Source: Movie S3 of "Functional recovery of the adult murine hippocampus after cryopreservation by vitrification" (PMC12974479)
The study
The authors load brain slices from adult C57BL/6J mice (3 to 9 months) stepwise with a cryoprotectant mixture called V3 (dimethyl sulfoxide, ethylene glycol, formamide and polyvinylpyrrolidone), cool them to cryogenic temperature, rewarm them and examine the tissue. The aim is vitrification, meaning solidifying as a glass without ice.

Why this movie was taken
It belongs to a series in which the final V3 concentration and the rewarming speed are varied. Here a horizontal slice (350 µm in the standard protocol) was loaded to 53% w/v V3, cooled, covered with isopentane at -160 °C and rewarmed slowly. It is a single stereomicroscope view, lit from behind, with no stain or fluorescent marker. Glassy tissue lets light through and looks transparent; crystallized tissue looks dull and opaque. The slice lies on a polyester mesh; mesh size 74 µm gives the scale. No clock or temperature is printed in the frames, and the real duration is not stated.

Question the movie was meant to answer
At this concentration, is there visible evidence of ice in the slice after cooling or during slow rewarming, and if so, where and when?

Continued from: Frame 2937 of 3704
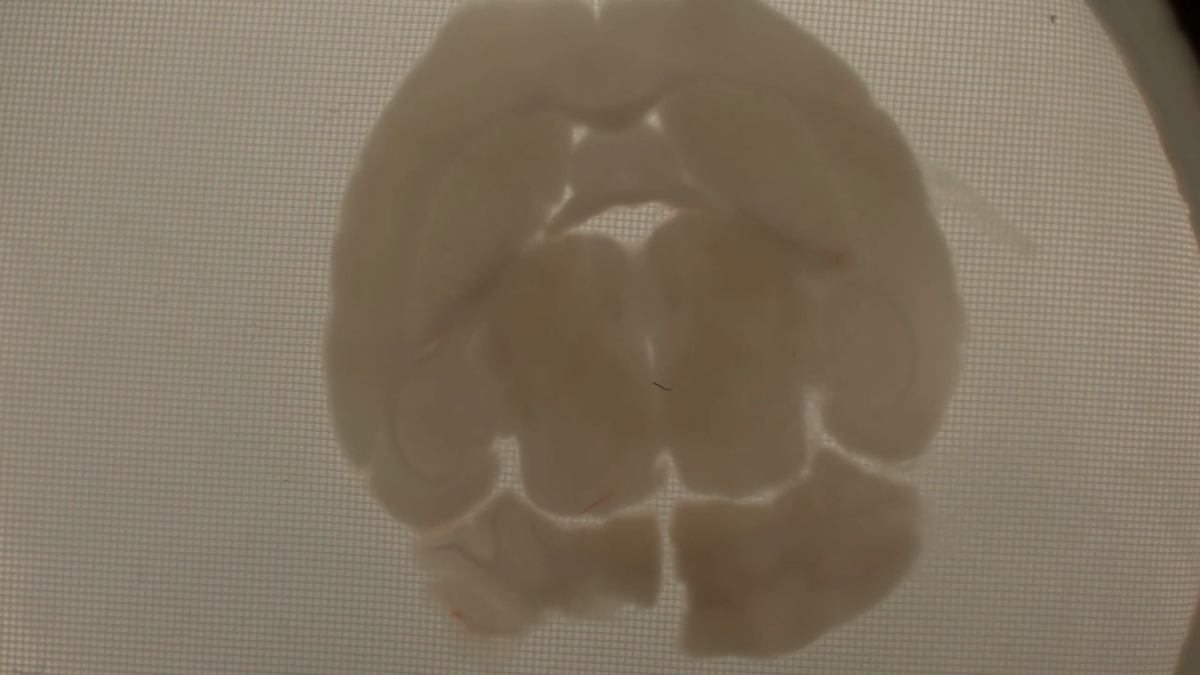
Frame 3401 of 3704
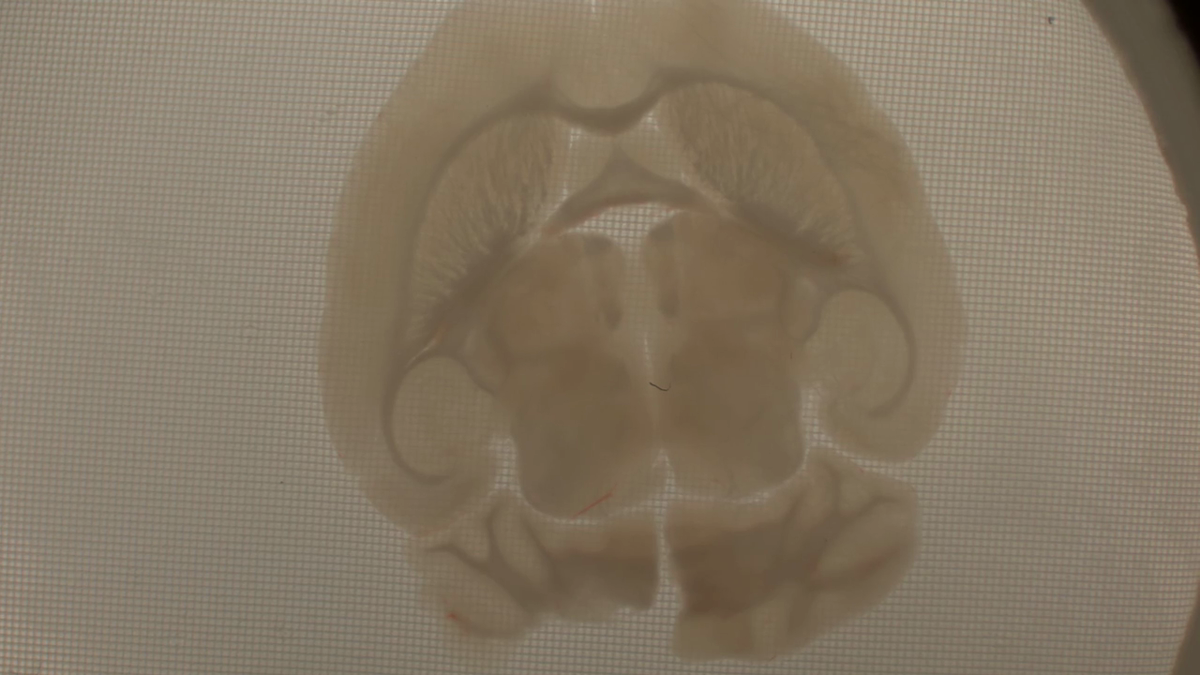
The slice is now clearly melting, and by the end clearing has nearly stopped. Grey matter that had gone dull passes light again, and mesh shows through the septum, hippocampi, thinner cortex and midline tissue. The once-translucent cortex rises from about 70% to 84% of the bare-mesh light, the cortex that was dull at first from 70% to 80%, and the hippocampi from 66-70% to about 80%. The mesh outside hardly changes, so loss of scattering inside the tissue, most simply ice dissolving into the surrounding V3, explains this better than optics.

Clearing is fastest at about frames 3050 to 3250 and has levelled off by about 3350. Regions move almost together. The paler cerebellar piece has nearly finished already, the cortex that was dull at first comes next, and hippocampi, striatum and the once-translucent cortex follow. The thalamus completes its rise last, by a small margin, revealing paired dark tracts beside the midline. Tracts beneath the cortex and around the hippocampi are now strongly dark on both sides, so myelin is again the main scatterer. Midbrain and medial cerebellum stay duller than cortex, but the midbrain half that began smooth is back to the transmission it had when first seen, about 68%, so dense myelin or thicker tissue explains it without residual ice.

Opacity that reverses on warming strongly supports ice at 53% V3, and the cortex's earlier dulling shows that some grew after the isopentane was added. Regained transparency does not mean undamaged cells. The streak beside the cortex disappears, favouring a film over pia.

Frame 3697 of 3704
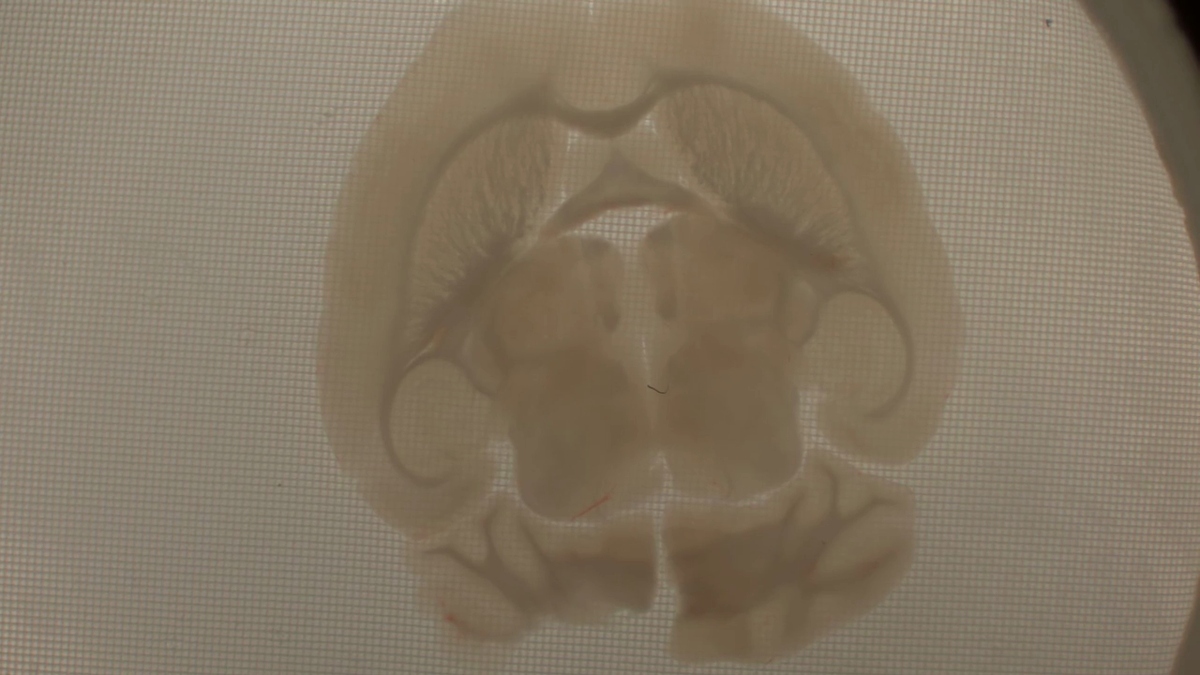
The slice shows no further melting: the clearing has reached its plateau, and no region changes by more than about 1% of the bare-mesh light. Cortex, septum and hippocampi stay translucent with mesh showing through them, and the corpus callosum, hippocampal fibre layers and striatal bundles keep their places. Most of the ice has probably dissolved into the surrounding V3, leaving myelin as the main scatterer. The midbrain and medial cerebellum remain duller but steady, and the midbrain is similar on both sides, as dense myelin or thicker tissue would be; a little ice could persist.

The two cortices now nearly match, at about 85% and 80%, whereas they differed as 87% and 60% when first seen. The early dullness of one hemisphere was therefore reversible rather than a fixed thickness difference. Its pale tracts at the start, now dark, favour ice formed during cooling over a surface film. The once-translucent cortex dulled and then cleared to its starting level, which is the best evidence for growth during slow rewarming. At 53% V3, ice was probably suppressed in neither step.

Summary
V3 replaces part of the brain's water and makes the rest so viscous on cooling that it can set as glass. Slow rewarming restores mobility, letting any nuclei grow into light-scattering ice until warming dissolves it.

The slice is already patchy when first seen (frame 89). One hemisphere, the thalamus and the cerebellar piece on the other side are dull; the opposite cortex and hippocampus, one midbrain half and the other cerebellar piece are translucent. Specks then build in that glassy cerebellum before cold liquid, almost certainly isopentane, arrives near frame 253. From about frame 500 the translucent regions dull together, without a front, reaching half their loss near 840–1065 and a plateau by about 1500. The once-translucent cortex falls from about 92% to 65% of the light through bare mesh, the other from 65% to 54%. Opacity lasts until about 2500. Clearing is fastest near 3050–3250 and ends by about 3350, when mesh shows through cortex, septum and hippocampi, and myelin supplies the contrast. Structure at this scale survives; cell viability is not shown.

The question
Yes, very probably in both steps. After cooling, ice is the best explanation for the dull regions. They predate the isopentane, their tracts are pale against darker grey matter as in fully opaque tissue (frames 97–246 and 1657), and they later clear. During rewarming, the remaining translucent tissue turns opaque (729–1657), so essentially the whole slice is affected, and then melts (2849–3401). The surroundings show no comparable opacity. Companion movies agree: the authors describe near-complete crystallization on cooling at 52%, partial at 54%, and completion on rewarming in both, while a 65% slice does not change.

Limits remain. No temperature is shown, some early grain was surface scatter that faded under liquid, and slight warming before the isopentane cannot be excluded. Reversible phase separation of V3 could also scatter light, so opacity alone does not identify ice.

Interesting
1. Contrast reverses in some tracts. Those beneath the cortex and around the hippocampus are dark in clear tissue and pale in opaque tissue, whereas a band between thalamus and striatum, probably fimbria or internal capsule, is dark at first, at 2385 and at the end. Human MRI modelling puts myelin at about 2% of volume in cortical grey matter and 41% in corpus callosum (PMC4756127), so grey matter may simply hold more freezable water; fibre orientation may explain the exception. The reversal is fairly certain, the cause is not. Cryo-Raman mapping of ice and V3, beside myelin-deficient slices, would test it.

2. Early dullness ignores anatomy and symmetry, and the dull cerebellar piece is not on the side of the dull hemisphere. Chance nucleation in separate pieces fits this best; uneven V3 loading is an alternative. My confidence is moderate that it is ice, low about why there. Repeated slices, flipped during loading and imaged with temperature, would show whether the pattern follows position.

3. Cortex dull from the start clears earlier than cortex that froze later: half-way at about frame 2890 against 3020, with the hippocampi in the same order but closer. Other regions clear almost together, except the lateral part of one cerebellar piece, which leads. Ice grown on rewarming may be finer and scatter for longer, or local V3 or warming may differ. The order is moderately certain, the cause is a guess. Calorimetry and crystal sizing by cryo-microscopy in both hemispheres would separate these.

